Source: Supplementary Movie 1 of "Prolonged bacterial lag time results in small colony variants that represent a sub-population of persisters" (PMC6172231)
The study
The authors sample Staphylococcus aureus from abscesses, host cells and acidic or neutral liquid cultures, and use automated plate imaging and single-cell time-lapse microscopy to study colony size, the time to first division and survival in antibiotics.

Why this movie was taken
It shows representative single bacteria on agar pads with fresh growth medium, after pre-exposure to acidic or neutral medium, at different antibiotic concentrations. Bright-field, 100x oil objective, 37 °C; no fluorescent marker. Six panels: columns are the pre-exposure pH (labelled pH 5 and pH 7; the text gives 5.5 and 7.4); rows are no antibiotic (ctrl), the minimum inhibitory concentration (MIC) and ten times that (10 MIC). The antibiotic is not named for this movie; it is probably flucloxacillin. The strain is probably Cowan I. One frame every 30 min; the printed clock runs from 01:00 h to 15:30 h. Scale bar 5 µm.

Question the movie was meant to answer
What do individual bacteria do over time on fresh medium, and does it differ with the pre-exposure pH and the antibiotic concentration?

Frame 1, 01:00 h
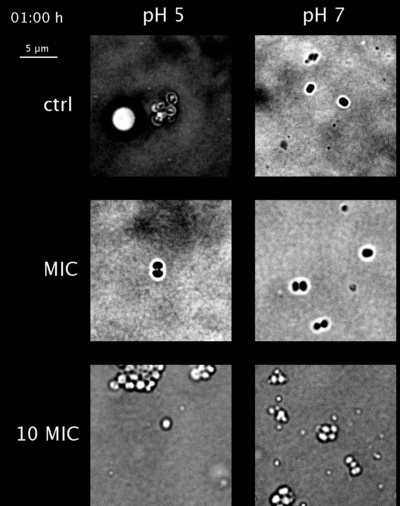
Each *Staphylococcus aureus* cell is a sphere about 1 µm across, held against its own turgor by a peptidoglycan wall. To divide, it builds a septum across its middle, then splits into two hemispheres that round up. Successive division planes lie at angles to one another and daughters often stay attached, so the species forms pairs and clusters. On fresh medium, a cell coming from stress must first restore its metabolism and wall synthesis; this lag sets its time to first division. If the drug is flucloxacillin, it blocks the transpeptidases that cross-link new wall, so it kills mainly cells that are building wall. The experiment therefore asks whether acid exposure delays regrowth and whether that delay protects the cells.

At 1 h the bacteria are still singles, pairs and small groups. At MIC, the acid-exposed panel holds one diplococcus, while the neutral one holds two pairs and a more compact cell; the paired outlines record a division under way or recently finished, possibly before plating. Both 10 MIC panels already contain clusters, probably carried over from culture, so cluster size alone is not evidence of growth. One frame cannot separate lagging, growing and dead cells, and the dark or bright cell interiors reflect focus rather than viability. The 3 µm sphere beside the acid-exposed control group is too large for a normal coccus and is probably a bead.

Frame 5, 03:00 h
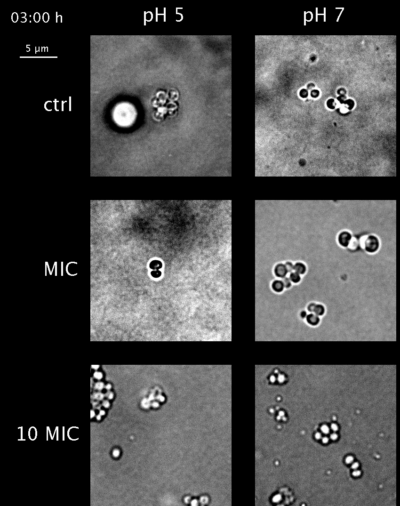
The neutral-exposed cells have left lag and are dividing in all three rows, while the acid-exposed ones show no clear division. In the neutral control, one compact coccus is a pair by 2 h and the other by 2:30 h, and both groups hold three or more cells by 3 h, so once metabolism and septum building restart, the next division follows within about an hour. At MIC, the compact cell becomes two by 2 h and one pair splits across its axis into a tetrad by 2:30 h, but the small partner in another pair stays inert. These cells look larger than the controls, which would fit weakly cross-linked wall stretching under turgor if the drug is flucloxacillin.

Ten times the MIC does not stop the first growth either. One elongated coccus in the central neutral cluster splits by 1:30 h, and the cluster's footprint grows by about 60% by 3 h. In another neutral cluster, one coccus loses refractility between 1:30 and 2 h and a neighbour follows by 3 h, probably early lysis.

The acid-exposed cells are later. At MIC the pair remains a pair, but one coccus widens by about a fifth while its partner does not, so that cell is probably leaving lag. The control shows at most slight enlargement, and no acid-exposed cell changes at 10 MIC.

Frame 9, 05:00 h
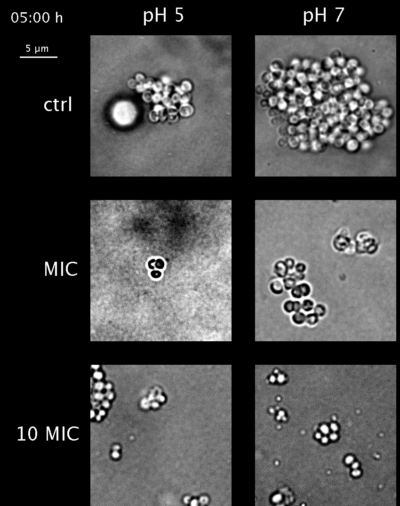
The neutral-exposed control cells are now in exponential growth, roughly doubling every half hour from about eight cells to around a hundred. Their two groups merge by 3:30 h because daughters stay together and push outward. The acid-exposed control leaves lag about an hour or more later: one side of its cluster gains a cell by 3:30 h and multiplies from 4 h to about two dozen cells by 5 h. Only some founders take part; two pairs along the edge stay unchanged, still lagging or dead.

At MIC, one coccus of the acid-exposed pair shows a partition by 3:30 h and a cleft by 4 h, and is two by 5 h, while its partner remains undivided. One daughter already has an open outline on the side facing its sister, possibly a faulty new wall. In the neutral panel, the separate upper group balloons by 4 h, then loses contrast with ragged outlines by 5 h, probably lysis through weakened wall if the drug is a β-lactam. The small partner that was inert now divides by 4:30 h and its daughters enlarge, so it was a late starter rather than dead.

At 10 MIC the neutral cells have stopped growing after their early start. One single acid-exposed coccus divides abruptly between 4 and 4:30 h: it lengthens by about a quarter and shows two bodies. Its acid-exposed neighbours stay unchanged.

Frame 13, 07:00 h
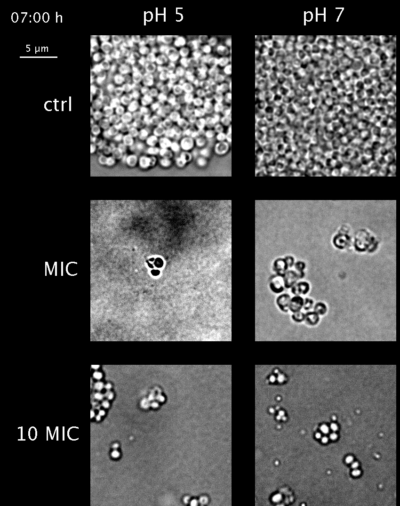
The acid-exposed control has caught up in growth rate. Its cluster roughly doubles every 30 to 40 min, from about two dozen cells at 5 h to a nearly filled field at 7 h, much like the neutral control, which fills its own field by 6:30 h. Acid exposure therefore mainly lengthens lag, and its effect fades once wall building and division resume. Recovery is uneven: the two founder pairs that had not divided by 5 h and one large coccus are carried outward at the colony rim without multiplying, at least to 6:30 h, so part of the inoculum is still lagging, damaged or dead.

At MIC, the neutral groups stop multiplying. A daughter of the late-starting cell swells to about 2 µm by 6 h, then has an opened, uneven outline by 6:30 h, and a neighbour in its group turns half pale by 7 h; the upper remnants persist as ghosts. This sequence of late division, swelling and collapse is consistent with growth failing at the wall. The acid-exposed trio gains no cell and is being damaged as well: its undivided coccus shrinks abruptly between 5:30 and 6 h, losing about a quarter of its visible area, and the open daughter's outline breaks by 7 h. Both are probably losing turgor or contents.

At 10 MIC, the two acid-exposed daughters move apart from about 0.8 to 1.2 µm by 6 h and then stop. The other cells do not change, which could mean dormancy or death.

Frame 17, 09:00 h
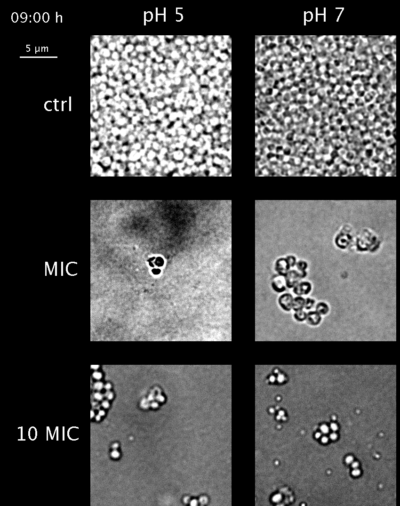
The acid-exposed control keeps growing and fills its field by 7:30 h. After that, the packed cocci change neighbours at every frame and the large cells near the old rim are pushed out of view, so the colony is still expanding beyond the field. By 9 h its cells look smaller and more tightly packed; probably crowding and nutrient limitation are beginning to cut cell size, though cells stacking into layers would look similar. The neutral control is ahead: from about 8 h much of its pattern carries over from frame to frame, so growth within its layer is already slowing.

At MIC, the neutral groups add no cells. One dark coccus in the lower group, probably descended from the cell that started late, turns pale and looks smaller between 8:30 and 9 h, long after its neighbours paled. If its wall failed, it lost turgor and contents; death here is thus probably staggered, with a late start followed by a late collapse. The acid-exposed trio still does not multiply, so its one division has not led to sustained growth; its broken daughter stays broken while the sister keeps a round, dark outline.

The 10 MIC cells stay unchanged, neither dividing nor visibly lysing, which leaves their viability open.

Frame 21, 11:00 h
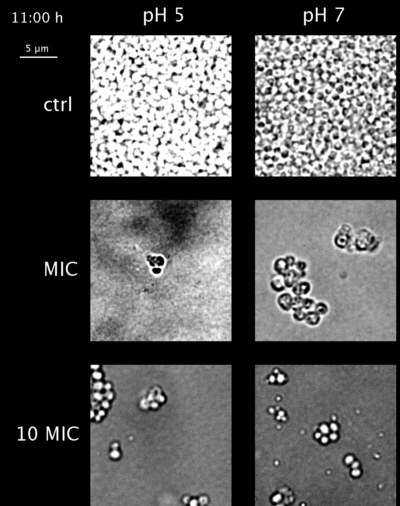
The neutral control population has probably left exponential growth, as it runs short of nutrients, oxygen and space: by about 10 to 10:30 h nearly every coccus and gap keeps its place from frame to frame. The acid-exposed control is slowing too but lags behind. Several of its gaps stay recognisable from about 10 to 11 h, whereas cells had changed neighbours at every frame before, yet much of its pattern still shifts, as expected of a population that started later. Little net displacement means little new growth pushing within the layer, although division into other layers could be missed. The acid-exposed cells look brighter and more merged, but stacking, focus or saturated contrast could do that, so brightness is no measure of growth.

At MIC, the acid-exposed trio deteriorates further: from about 10:30 h the already broken daughter looks more fragmented at its outer edge. This fits continuing disintegration after wall failure better than a new division. Its sister stays dark but starts to lose its sharp edge on the side facing the broken cell, and the shrunken undivided coccus does not change. The neutral groups add no cells, and their pale remnants persist.

The 10 MIC cells are unchanged, so their viability is still open.

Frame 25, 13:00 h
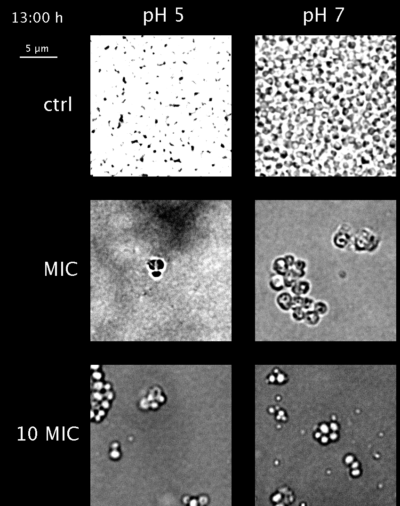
The neutral control population has probably settled into stationary phase. Individual cocci and their gaps can be followed from 11 to 13 h with hardly any displacement, firmer evidence of arrest than before, because dividing cells would push their neighbours. The acid-exposed control is approaching the same state: more of its gaps keep their places with each frame, clearly so from about 12 h, two hours or so behind the neutral cells. Its gaps also shrink to isolated specks. Cells adding mass or stacking in layers could do this, but so could the rising, saturated brightness, so the shrinking itself is not evidence of growth.

At MIC, the broken daughter of the acid-exposed cell's single division stays split by pale bands. Its sister, so far the most intact of the three, changes by 13 h: it pales along the whole side facing the broken daughter and its dark area shrinks. It may be losing contents in turn, although a focus change could look similar. The trio gains no cell. The neutral groups remain arrested, with only small changes inside damaged cells.

The 10 MIC cells still neither multiply nor visibly lyse.

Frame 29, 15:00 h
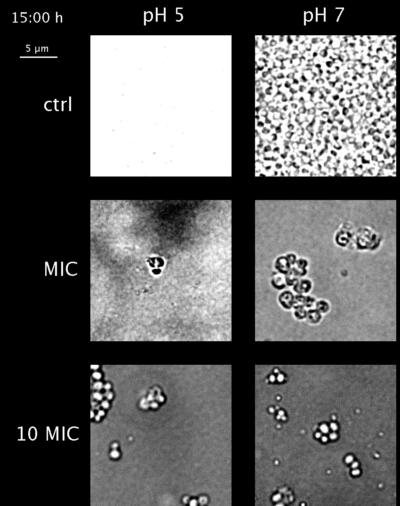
Neutral-exposed control cells remain in apparent stationary phase, with the same cocci and gaps keeping their places from 13 to 15 h. The acid-exposed control population probably has stopped spreading within its layer too: many gaps stay in place through 14:30 h, and a few survive as faint specks at 15 h. Their near-complete loss in that last half hour is too abrupt for growth and is best explained by saturated contrast, although stacking remains possible.

At MIC, the acid-exposed trio gains no cell. The broken daughter and the shrunken undivided coccus keep their shapes, while the sister's pale inner side persists, so the one division still leads nowhere. The neutral groups stay arrested, and their damaged cells persist as remnants rather than dispersing.

The 10 MIC cells are still unchanged, so the drug has allowed no further growth after the few early divisions, whichever the pre-exposure. Telling dormant cells from dead ones would require removing the drug and watching for regrowth.

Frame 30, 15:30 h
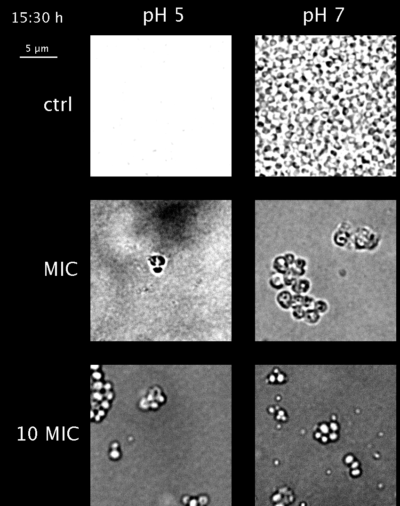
No population visibly changes state in this last half hour. The neutral control cocci keep their places, as expected in stationary phase, while the acid-exposed control is too saturated to read. At MIC, the acid-exposed trio still has three cells, and the neutral groups shift as intact units without adding or losing a cell, so this is drift rather than growth. The 10 MIC cells neither divide nor break up.

Across the movie, acid exposure delayed the first division in every row: by roughly an hour or more without drug and by about two to three hours in the few cells seen dividing at MIC and 10 MIC. Without drug the late cells then grew about as fast as the neutral ones. The drug did not prevent a first division at either dose, but no drug-treated group kept growing. At MIC, the neutral cells divided early, swelled and lysed or became damaged; the acid-exposed pair divided once, late, then also shrank and broke down. This fits the idea that cells meet a wall-targeting drug's damage when they resume wall synthesis, so a longer lag postpones it, but one trio cannot establish it, and any survival advantage remains unshown here.

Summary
Staphylococcus aureus* grows by building a septum, splitting, and keeping its daughters attached. Cells from stress must first restore metabolism and wall synthesis. Without drug, the neutral-exposed cocci divided by 2 to 2:30 h, reached around a hundred cells by 5 h and filled their field by 6:30 h. The acid-exposed cluster added its first cells by about 3:30 h, from only some of its founders, then multiplied at a similar rate and filled its field by 7:30 h. The neutral population stopped rearranging by about 10 h and the acid-exposed one about two hours later, probably entering stationary phase, although saturated contrast hides the acid-exposed cells at the end. At MIC, the neutral cells divided from 2 h, then swelled. One group ballooned and probably lysed by 5 h, and the others stopped multiplying by 7 h and became damaged. This fits failure of newly built wall if the drug is a β-lactam. The acid-exposed pair made one division by 5 h; its undivided coccus then shrank and one daughter broke open by 7 h. At 10 MIC, a neutral cluster divided once and grew until about 3 h, cells in another neutral cluster probably lysed between 1:30 and 3 h, and one acid-exposed coccus divided at 4:30 h; after that nothing multiplied.

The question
The movie answers it partly. Individual bacteria restart, divide, and then either keep growing without drug or stop after one or a few divisions with it. Acid pre-exposure delayed the first division in each row: about 3:30 h against 2 to 2:30 h without drug, 4 to 5 h against 2 to 2:30 h at MIC, and 4:30 h against 1:30 h at 10 MIC. At MIC, neutral cells made several divisions before swelling and damage, while the acid-exposed pair made one and then deteriorated too, so delay may postpone damage rather than prevent it. Only a few cells were seen to divide with drug, and most acid-exposed cells at 10 MIC never did. Survival is unanswered, because the drug is never removed. Starting cluster sizes also differ between panels.

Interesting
First, neighbouring cells differ in fate. One coccus of the acid-exposed MIC pair divides while its partner does not, and several acid-exposed control founders ride at the colony rim without multiplying. Lag may vary even between sisters, or the silent cells may be dead. I am confident of the difference, not its cause. Tracking many pairs with a fluorescent D-amino acid and a viability dye would test it.

Second, a late start is followed by a late collapse within one neutral MIC group. A small coccus inert until about 3:30 h divides by 4:30 h, and its probable descendants swell by 6 h and collapse between 6:30 and 9 h, after the upper group had lysed by 5 h. This is what killing tied to wall synthesis predicts; β-lactams are known to be poor at killing non-growing cells, and a tolerant mutant selected with oxacillin has a longer lag [PMC6029783]. It is one lineage. Plotting first-division time against lysis time for many cells would test it.

Third, the neutral cells swell and lyse more at MIC than at 10 MIC, where growth stops after about one division. A high dose may stop growth before autolysins open the wall, as proposed for paradoxical high-dose survival (the Eagle effect). Confidence is low, since focus and starting cells differ. A dose series with matched cells, an autolysin mutant and drug washout would test it.

